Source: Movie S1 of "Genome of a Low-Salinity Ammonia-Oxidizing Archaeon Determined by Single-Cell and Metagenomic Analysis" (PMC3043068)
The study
The authors sequence the genome of an ammonia-oxidizing archaeon (Candidatus Nitrosoarchaeum limnia SFB1) from an enrichment culture started from low-salinity San Francisco Bay sediment. They combine metagenomic reads with reads from single cells, which are picked with laser tweezers inside a microfluidic chip and amplified there.

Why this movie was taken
It documents the sorting method. It shows the last stage of sorting one cell (90507.21), in the part of the chip beyond the second gate valve. Sorted cells are under one micron long, and the sample was treated with proteinase K before sorting. Single grey-scale panel, no fluorescent marker; the paper describes a phase-contrast objective for this system. The black arrow is a drawn fiducial; the laser trap is fixed near its end. The microscope stage, and so the chip, can be moved relative to the trap, and the trap beam can be interrupted. The pixels visible in the arrow are 0.106 µm wide; whether this equals one pixel of this file is unsure. No clock or frame interval is given.

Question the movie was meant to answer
How does a single cell near the trap position behave, relative to the arrow and the surroundings, while the stage and trap are operated?

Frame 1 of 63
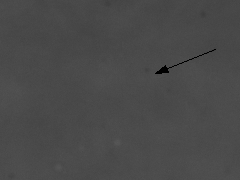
The subject is a single microbial cell from an ammonia-oxidizing enrichment, probably the archaeon Nitrosoarchaeum, although its shape alone cannot identify it. These archaea gain energy by oxidizing ammonia to nitrite and fix their own carbon. Proteinase K was probably used to digest the proteins that glue cells to each other and to the chip; whether this cell is still metabolically active is unknown.

A cell under one micron long, suspended in water, is constantly jostled by solvent molecules. A focused laser can hold it because the cell refracts light more strongly than water and is drawn toward the focus. The test is therefore physical: a held cell should stay near the arrow tip while the chip moves, whereas a freed cell should diffuse and one stuck to the wall should move with the chip. The N. limnia genome also encodes motility genes, so swimming is a possible alternative.

Here a small, faint dark body lies just beyond the arrow tip, the best candidate for the cell. It is barely darker than the medium, as expected for so little refractive material. No crowd of similar bodies surrounds it; the few other faint dark and bright spots could be out-of-focus particles or marks on the chip or optics. One frame cannot show whether the candidate is trapped, free or stuck.

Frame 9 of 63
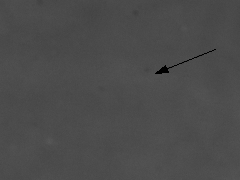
The cell is behaving as if the laser trap holds it while the chip is carried past. It keeps its place just beyond the arrow tip, while the surrounding dark and bright spots all shift together away from the arrow's tail, in alternating longer and shorter steps that average about 0.9 µm per frame. They travel roughly 7 µm if the arrow's pixels set the scale, many times the cell's length. This rules out a cell stuck to the chip wall, and free diffusion or swimming would hardly cancel that motion so exactly. Most likely the stage is moving: water drags on the cell, and the optical gradient force pulls it back toward the focus. The uneven steps probably come from irregular frame timing.

Another faint dark body passes about 2 µm away without being captured, consistent with the trap's short reach. The spots' shared motion shows they are not fixed marks on the camera; they are probably chip features or attached particles. The candidate itself could still be such a mark, so interrupting the beam is the decisive test.

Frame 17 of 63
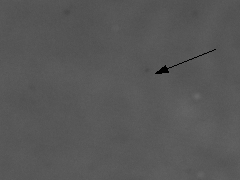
The cell remains held while the chip is carried another 7 µm or so past it, on the same provisional scale. It stays just beyond the arrow tip, and the surrounding spots pass at the same mean pace as before, still in longer and shorter steps. At constant speed, drag should push a trapped cell to a small, fixed offset where the optical force balances it. No growing lag appears, so the trap is probably well below its escape limit.

The neighbouring spots keep their spacing to within about 0.1 µm, including the faint body that passed earlier. Free submicron cells would wander independently, given enough time, so these are more likely attached to the chip. That makes the earlier pass weaker evidence of the trap's short reach, since an attached body could resist capture anyway.

Moving a lone cell through fluid with few visible free neighbours would help keep foreign DNA out of its amplification. A fixed optical mark is still not excluded.

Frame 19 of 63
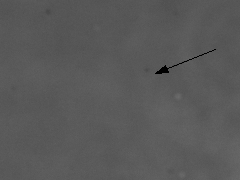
The cell does not visibly change: it is still apparently held against the moving water. The chip-borne spots shift together by about 2.0 µm on the provisional scale, roughly 1.3 µm in the first step and 0.7 µm in the second, while the dark body beyond the arrow tip stays put to within about one arrow pixel. This long-short pair continues the alternation seen since the first frames at an unchanged mean pace, so it is not evidence that the stage is slowing; irregular frame timing remains the likeliest cause.

With steady flow, drag on the cell should be constant and no resettling is expected, so its stillness here adds little about trap stiffness. The spots also shift alternately to either side of their path by roughly 0.1 µm, probably a slight stage vibration, and the cell does not share it. That again shows it is not attached to the chip. The beam has given no sign of interruption, so a fixed optical mark remains possible.

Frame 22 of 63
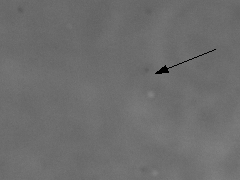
The cell still keeps station at the trap position while the chip is drawn past it. The chip-borne spots move on together by nearly 3 µm on the provisional scale, in steps of about 1.1, 0.6 and 1.1 µm. They continue the long-short alternation at an unchanged mean pace, which suggests irregular frame timing rather than a stage that keeps slowing. The drag on the cell is therefore probably steady, and its small trap offset should be constant too.

A bright spot comes within roughly 2.6 µm of the cell without departing from the shared motion. That is several cell lengths away, so it fits either an attached body or one beyond the trap's reach. The whole background brightens by about a fifth, and the cell's dark contrast deepens at the same time. This is probably a change of illumination or camera gain, not a change in the cell, which shows no response. Release remains untested.

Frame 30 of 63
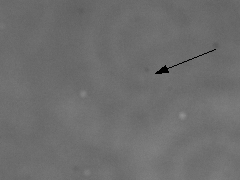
The cell still behaves as trap-held cargo, having now stayed in place while about 26 µm of chip passed it since the first frame, dozens of cell lengths on the provisional scale. The chip-borne spots move about 7 µm in this interval at nearly the same mean pace, and the cell shifts by no more than about one arrow pixel. The steps remain uneven and roughly fit the earlier long-short pattern, which again favours irregular frame timing.

A swimming archaeon would have to match the flow's speed and direction throughout, so motility remains a poor explanation. Proteinase K may also have damaged exposed surface proteins, perhaps including its swimming filaments.

A bright spot and a faint dark body newly enter on the arrow-tail side and move in step with the others, so they are probably also attached to the chip. The trap would leave such particles behind as it carries the cell. With no sign of release, a fixed optical mark is still possible.

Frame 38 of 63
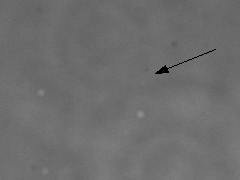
The cell comes through a real change in the ride: the chip stops, while the cell stays at the trap position to within about one arrow pixel. The chip-borne particles keep their earlier pace for about 3.4 µm on the provisional scale; then one picture is repeated, they advance another 1.0 µm, and they cease advancing. The stop looks abrupt. The repeated picture could be mistaken for a slowing, but no gradual deceleration is resolved. After the stop the particles shift sideways by about 0.1 µm and back, as they did during transport. This is probably stage vibration and not a run in a new direction. The cell does not share it.

As flow falls, drag on a trapped cell should vanish and let it settle at its resting point near the focus. No such shift is resolved, so any drag offset was probably below about 0.05 µm, consistent with a comfortably stiff trap. A fixed optical mark would also stay put, however. The beam shows no sign of having been interrupted, so release remains untested.

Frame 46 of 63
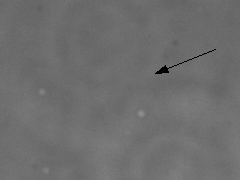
The cell has now left the trap and wanders on its own, most likely because the operator interrupted the beam. It first stays put, then shifts by about 0.25 µm and moves away alongside the arrow, ending about 2.5 µm from its old place on the provisional scale. Its path bends, with two jumps of nearly 1 µm and one of 0.8 µm, then much smaller steps. The chip-borne particles shift together by only about 0.2 µm, so the chip is not carrying it.

This rules out a fixed optical mark and a cell stuck to the wall. Such uneven, turning steps suit Brownian motion of a submicron body, though residual flow or brief swimming could contribute. The small chip jolt probably did not tear it free: the cell had already moved from the trap one frame before the jolt, and it withstood much faster transport. The beam itself is not visible, so its interruption is inferred. Recapture remains untested.

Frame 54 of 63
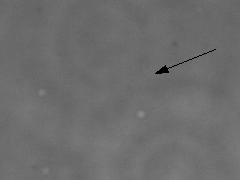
The freed cell keeps wandering and then drifts out of the focal plane, so that it can be followed only intermittently. It first moves about 0.55 µm toward the arrowhead, then about 1.05 µm back toward its old trap position in a single step, then 0.4 and 0.75 µm away again. The chip-borne particles shift by less than 0.1 µm. These reversals weaken steady residual flow as the cause and fit Brownian motion, though a brief swim is not excluded.

The cell's dark contrast then weakens, and in the next frame a pale centre with a dark surround lies within one step of it. This is very probably the same cell with its contrast inverting as it moves along the optical axis, which in phase contrast turns a small dark body bright. The attached particles stay unchanged, so a general focus change is unlikely. The body is then lost for a frame, and a bright spot appears beneath the arrowhead nearly 2 µm away. It could be the same cell, but the break makes this a guess. No distinct body is visible at the end of the interval, and the drawn arrow may hide one. Recapture is still not shown.

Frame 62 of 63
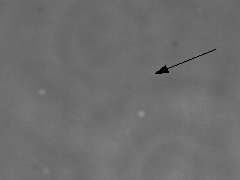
The freed cell most likely keeps diffusing along the optical axis, passing back close to the trap position without being stably recaptured. A bright spot appears about 0.5 µm from that position, moves roughly 0.7, 0.5 and 0.7 µm in successive frames, and ends the last of these within about 0.1 µm of it. It does not stay as a compact body: over the next frames it spreads into a pale ring with a dark surround, drifts toward the arrowhead and fades. The chip-borne particles shift by less than 0.1 µm and keep their appearance, so neither stage motion nor a general focus change explains this.

A bright spot widening into a ring is what a small body shows as it moves ever further from focus, so it is leaving in depth rather than vanishing. It is probably the same cell with inverted contrast. However, it reappears over 2 µm from the last bright sighting, further than earlier steps would suggest, so a second particle is possible.

A trap-held cell stayed within about one arrow pixel even in fast flow, so this wandering argues against stable recapture. A brief or off-focus optical pull cannot be excluded, since the body lingers within about 1 µm of the trap for several frames. Diffusion needs no metabolism, so the movement does not show that the cell is alive.

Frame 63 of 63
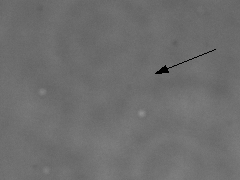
The cell does not visibly return in this last step: it is probably still diffusing away from the focal plane. The faint, spread-out patch beside the arrowhead in the previous frame has weakened to the limit of detection, and no distinct body lies at the trap position or near the arrow. The attached particles remain visible and shift by less than about one arrow pixel, so the chip is essentially at rest and focus has not generally changed. One frame is too short to tell whether the cell is lost or merely out of view, and it could also lie under the drawn arrow.

The movie therefore ends without showing recapture. Its strongest evidence is the contrast between a body that held station while the chip moved and the same body wandering once the chip had stopped. This shows that holding was reversible and that the cell was not stuck to the wall, probably because the beam was interrupted. It does not show the cell's identity, viability or arrival in an amplification chamber.

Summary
A submicron cell, possibly the archaeon *N. limnia*, is pushed about by solvent molecules in water. A focused laser can hold it because it bends light more strongly than water, provided this optical pull exceeds drag and thermal motion. No clock is given, so times are frame numbers and distances use the provisional scale.

In frames 1–30 the cell stays just beyond the arrow tip, within about one arrow pixel, while roughly 26 µm of chip passes. The chip stops abruptly by frame 36, after about 31 µm in all, and the cell still holds its place until frame 40. From frame 41 it leaves, probably because the beam was interrupted, and by frame 46 it has wandered about 2.5 µm. It then turns back and forth until frames 50–51, when its contrast weakens and inverts, a sign that it is leaving focus. A bright spot, probably the same cell, is seen in frame 53 and again near the trap position in frames 55–58. It then spreads into a pale ring and fades. No distinct body is visible at the trap in frame 63.

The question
The movie answers partly. While the chip moves (to frame 36), the cell stays fixed relative to the arrow and the attached particles pass it together, as expected for a trapped cell moved relative to the chip. Once the chip is nearly at rest (frames 41–51), the cell wanders independently of the arrow and particles. This rules out a wall-stuck cell and a fixed optical mark, and shows reversible holding. Beam interruption is the likely cause but is not itself visible. Stable recapture is not shown: the bright body crosses the trap position but does not stay there as a compact spot. Continuous tracking breaks after frame 51, and the cell's identity, viability and delivery to an amplification chamber remain unknown.

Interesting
1. Neighbouring particles keep their spacing and follow the chip despite proteinase K. If they are cells, polysaccharide, DNA or surface charge may hold them, and they could contribute foreign DNA. Attachment is likely; its chemistry and their identity are guesses. DNA staining, and DNase or glycosidase treatment, would test this.

2. The freed cell takes steps of about 0.1–1 µm per frame and reverses. Brownian motion is most likely, but the genome's motility genes [PMC3835317] leave brief swimming possible. With known frame times, its displacements could be compared with those of killed cells and similar-sized beads, and of cells not treated with proteinase, whose filaments should be intact.

3. The held cell looks like a compact dot. Rod-shaped bacteria in a single stationary trap turn their long axis along the beam [PMC6911073], so a short rod could be seen end-on. After release the cell looks slightly longer in two frames, but movement during exposure or defocus could cause this, and the cell is near the resolution limit. Fast, high-magnification imaging during release could show whether it tumbles into a longer profile, with beads as a round control.

